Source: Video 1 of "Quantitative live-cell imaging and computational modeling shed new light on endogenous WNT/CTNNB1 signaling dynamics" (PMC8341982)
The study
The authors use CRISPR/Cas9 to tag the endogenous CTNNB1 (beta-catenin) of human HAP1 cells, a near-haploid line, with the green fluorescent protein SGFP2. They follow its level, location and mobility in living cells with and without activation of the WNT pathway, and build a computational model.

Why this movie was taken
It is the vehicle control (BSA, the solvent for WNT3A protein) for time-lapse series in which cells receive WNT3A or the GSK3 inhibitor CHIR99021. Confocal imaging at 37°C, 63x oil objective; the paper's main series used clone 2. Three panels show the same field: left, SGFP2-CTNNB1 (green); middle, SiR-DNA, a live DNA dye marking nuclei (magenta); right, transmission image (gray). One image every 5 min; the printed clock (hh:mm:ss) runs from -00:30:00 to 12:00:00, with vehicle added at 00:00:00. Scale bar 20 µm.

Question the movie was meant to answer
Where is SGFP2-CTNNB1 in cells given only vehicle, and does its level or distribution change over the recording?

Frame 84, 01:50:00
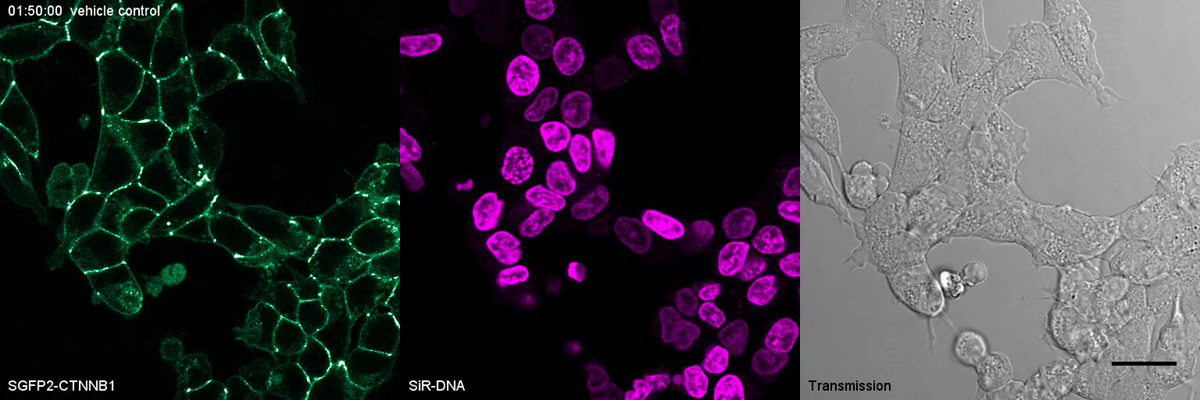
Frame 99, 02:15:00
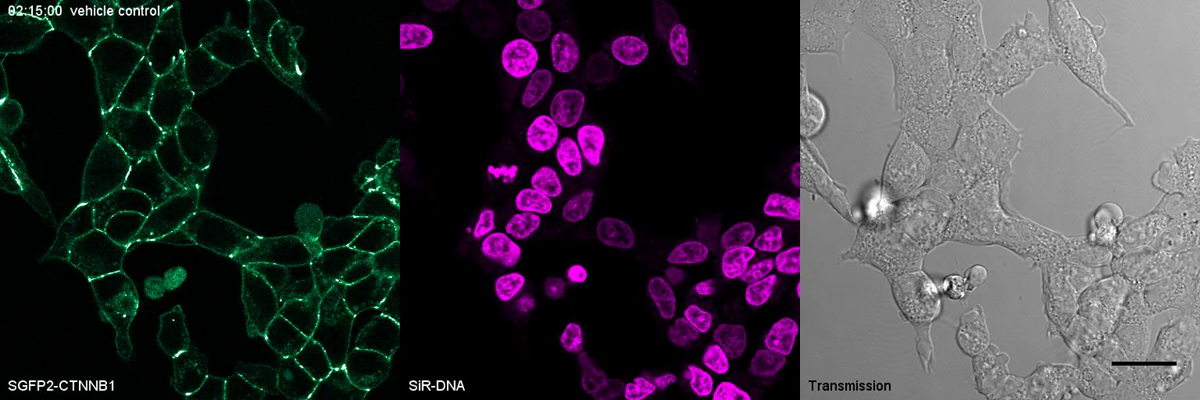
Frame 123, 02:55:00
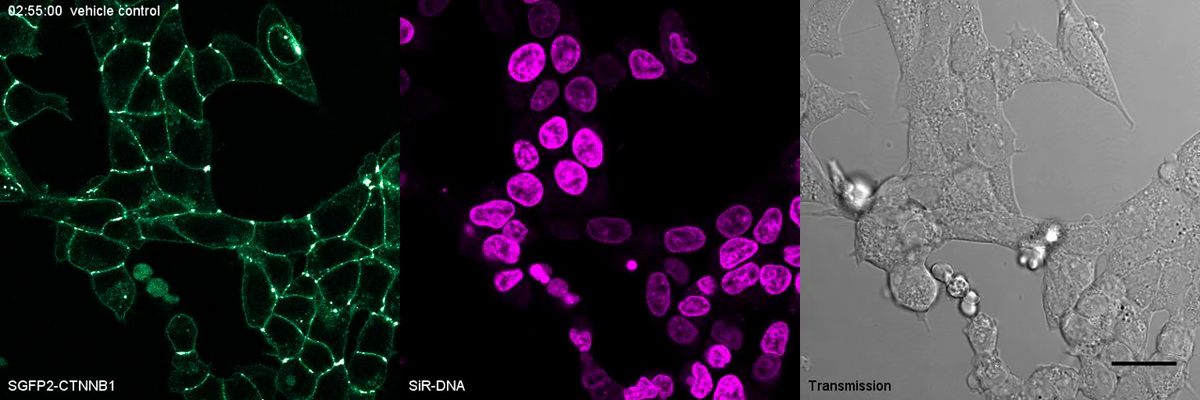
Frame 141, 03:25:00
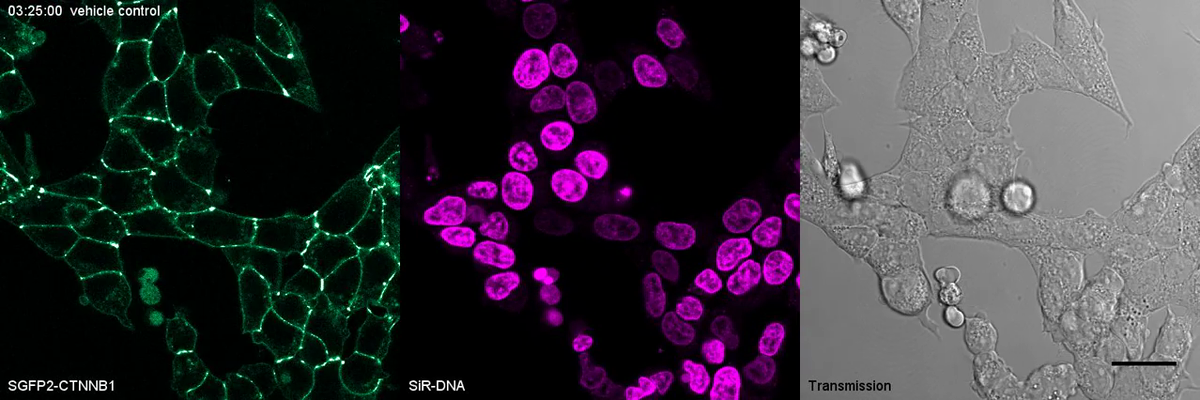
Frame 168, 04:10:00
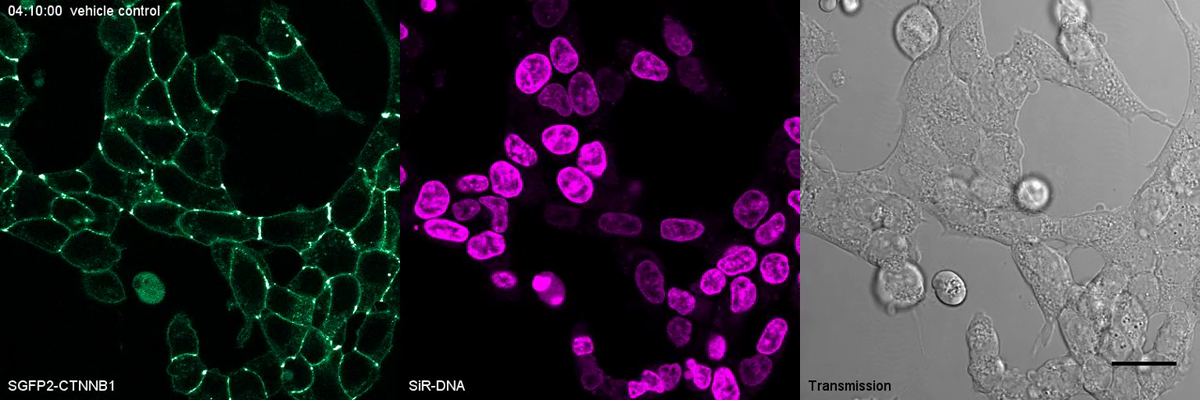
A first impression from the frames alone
A cell ringed by CTNNB1 inside its host's outline may have stayed there for hours and come out alive. Seen: after the 01:00 cleavage one daughter disappears against this margin cell. A compact DNA patch or small nucleus ringed by SGFP2-CTNNB1 then appears inside the outline at intervals (about 01:50, 02:15, 07:05, 08:35-09:05, 10:10-10:55). By about 11:20 a ringed cell takes its own place in the row with an interphase-like nucleus. Established: entosis can follow division, depends on cadherin contacts, and can end with release of a live inner cell. Inference: if this is one cell throughout, it is a reversible, mitosis-linked cell-in-cell state with a junctional CTNNB1 coat. The weak point is continuity, because the ring was lost from view for long stretches and overlap alone made a ring on the bridge daughter at 05:35-06:15.

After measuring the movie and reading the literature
A cell tucked into its neighbour, later reappearing
In one pair of cells a ring of the adhesion protein beta-catenin keeps coming into view inside a cell's outline over about nine hours, and a healthy-looking cell later takes a place in the row, but two other events show that cells merely lying over or under a neighbour look the same, so engulfment is not shown.

Engulfment is not shown by this movie. The tests that would show it, a z-stack and a label that follows one cell, cannot be run on a single slice, and the comparisons that could be run mostly favour a simpler reading.

What is seen in this one pair is real. A cell divides beside a margin cell; its upper daughter settles against that cell with its own nucleus until 01:30, then within five minutes the nucleus leaves the plane and only one outline remains. A tether to the sister still reaches the outline until about 02:15. From 01:45 to 11:05 closed beta-catenin rings come and go inside the outline. About 37 of 115 time points exceed the 95th percentile of 160 random points in the sheet (about 6 expected), and 15 exceed the 99th; the search path was chosen by eye. By 11:10-11:20 a cell with an interphase-like nucleus has its place in the row.

Several measurements go against one engulfed cell. The rings at 10:10-10:45 contain almost no DNA, unlike earlier ones. There is no convincing ring between 02:40 and 04:40, and the ring changes sides of the host nucleus between 08:05 and 08:30. It is no brighter than the host's free edge at 06:55-07:25, though 3.5-4.9 times as bright from 08:40. Another neighbour divides at about 10:15 and its second daughter is unaccounted for; a ring in the same place before, during and after that division argues against a swap but does not exclude it.

Most telling are two look-alikes. Elsewhere in this movie a ring around a dim nucleus appears at 03:20 inside a neighbour's outline, widens, bends the neighbour's nucleus into a crescent and is an ordinary cell by about 04:30. In Video 2 a margin cell does likewise between 05:10 and about 08:05. Neither followed a division seen at that spot, so only 1 of 3 ring-to-row events is linked to division. Cells lying over or under a neighbour can thus give the ring, the crescent nucleus and the "live exit".

The exit coincides with the host's own mitosis, which the first reader missed: rounding, condensation at 11:10, anaphase at 11:15. That host rounding exposes the other cell is untested inference from one event.

The paper's Figure 3 vehicle still at 8 h includes the ringed body, unmarked; its three supplements are population plots. Daughter-cell entosis with the midbody attached is published, as is escape during the mitotic cycle. I judge stacking or partial envelopment most likely, continuity of one cell 0.4, and complete reversible entosis 0.12.

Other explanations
1. True, largely enclosed cell-in-cell (entosis), 0.25 at some time; full cycle in one cell 0.12. FOR: post-division timing with tether, bright coat late, about 9 h duration. AGAINST: no vacuole; single slice; look-alikes 2 of 2 among the other events.

2. Different cells made early and late rings, about 0.3 for the final cell, plus a switch in the 2 h gap. FOR: the margin cell next to the host divides at f384-390 and its second daughter was never identified; f393 is blank; ring diameter goes from 5.3 (f384) to 7.5 um (f396); late rings lack DNA. AGAINST: a ring at the same place beside the right-hand junction before, during and after that division (f378-402); the emerged nucleus is larger (52-59 vs 31-36 um2, f432-450) and dimmer (60-76 vs 100-116) than the visible newborn's. The needed control, how unequal true sisters look, was tried on one other division but the sister nuclei were merged or out of plane, so the difference carries little weight; integrated DNA did not separate the two.

3. Perinuclear or Golgi signal or nuclear exclusion: under 0.1 for the clear rings; may explain the weak patches at f120-165 and f195-204.

4. Engulfed apoptotic body: under 0.05; bodies here are filled with green and have bright compact DNA.

5. Display, drift or splicing: under 0.05; regular 3-frame hold, shifts under 2 px at the tested steps, slow green decline. Focus or cell height does explain the blinking.

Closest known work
Nearest opened: PMC5505699 (Durgan 2017, passages). Same: a mitotic daughter internalises into an adherent neighbour with the midbody to its sister present; beta-catenin-stained junctions; alpha-catenin needed; occurs basally in adherent cancer lines. Differs: mostly Cdc42-depleted 16HBE, proven by optical sections and SBF-SEM; inner-cell death predominates.
Opened: PMC9816111 (Pals1, passages). Same: daughter engulfment, persistence, and inner-cell escape (about 19% of structures) at any point of the mitotic cycle. Differs: mouse mutant cortex.
Abstract only: PMC7563411 (inner cell may stay viable and leave later), PMC9102690 and PMC10907354 (entosis reviews; PMC10907354 gives crescent nucleus and vacuole as hallmarks), PMC4514802 (cells migrating over and into a monolayer; nearest to the stacking reading).
No HAP1 entosis report came up in one search. What is left as new is only a possible single HAP1 example with endogenous beta-catenin, not proven to be entosis.

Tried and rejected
Field-wide closed-ring detector: 604, 820 and 1760 hits in Videos 1-3, mostly ordinary cells, dropped; a parallel version returned nothing. Null A alone overstated the rings: 10% of random points pass its threshold. Sister-nucleus control failed on merged or out-of-plane nuclei. Automatic nucleus measurement failed at f420. Free-edge ratios near 1 at f273-282 may include contact with other cells, but are reported as against the double-membrane reading. Host nucleus indentation (f306, f324, f396-402) was judged by eye and is not specific. I did not confirm the first reader's bridge-daughter ring at 05:35-06:15; the crop opened did not target it.

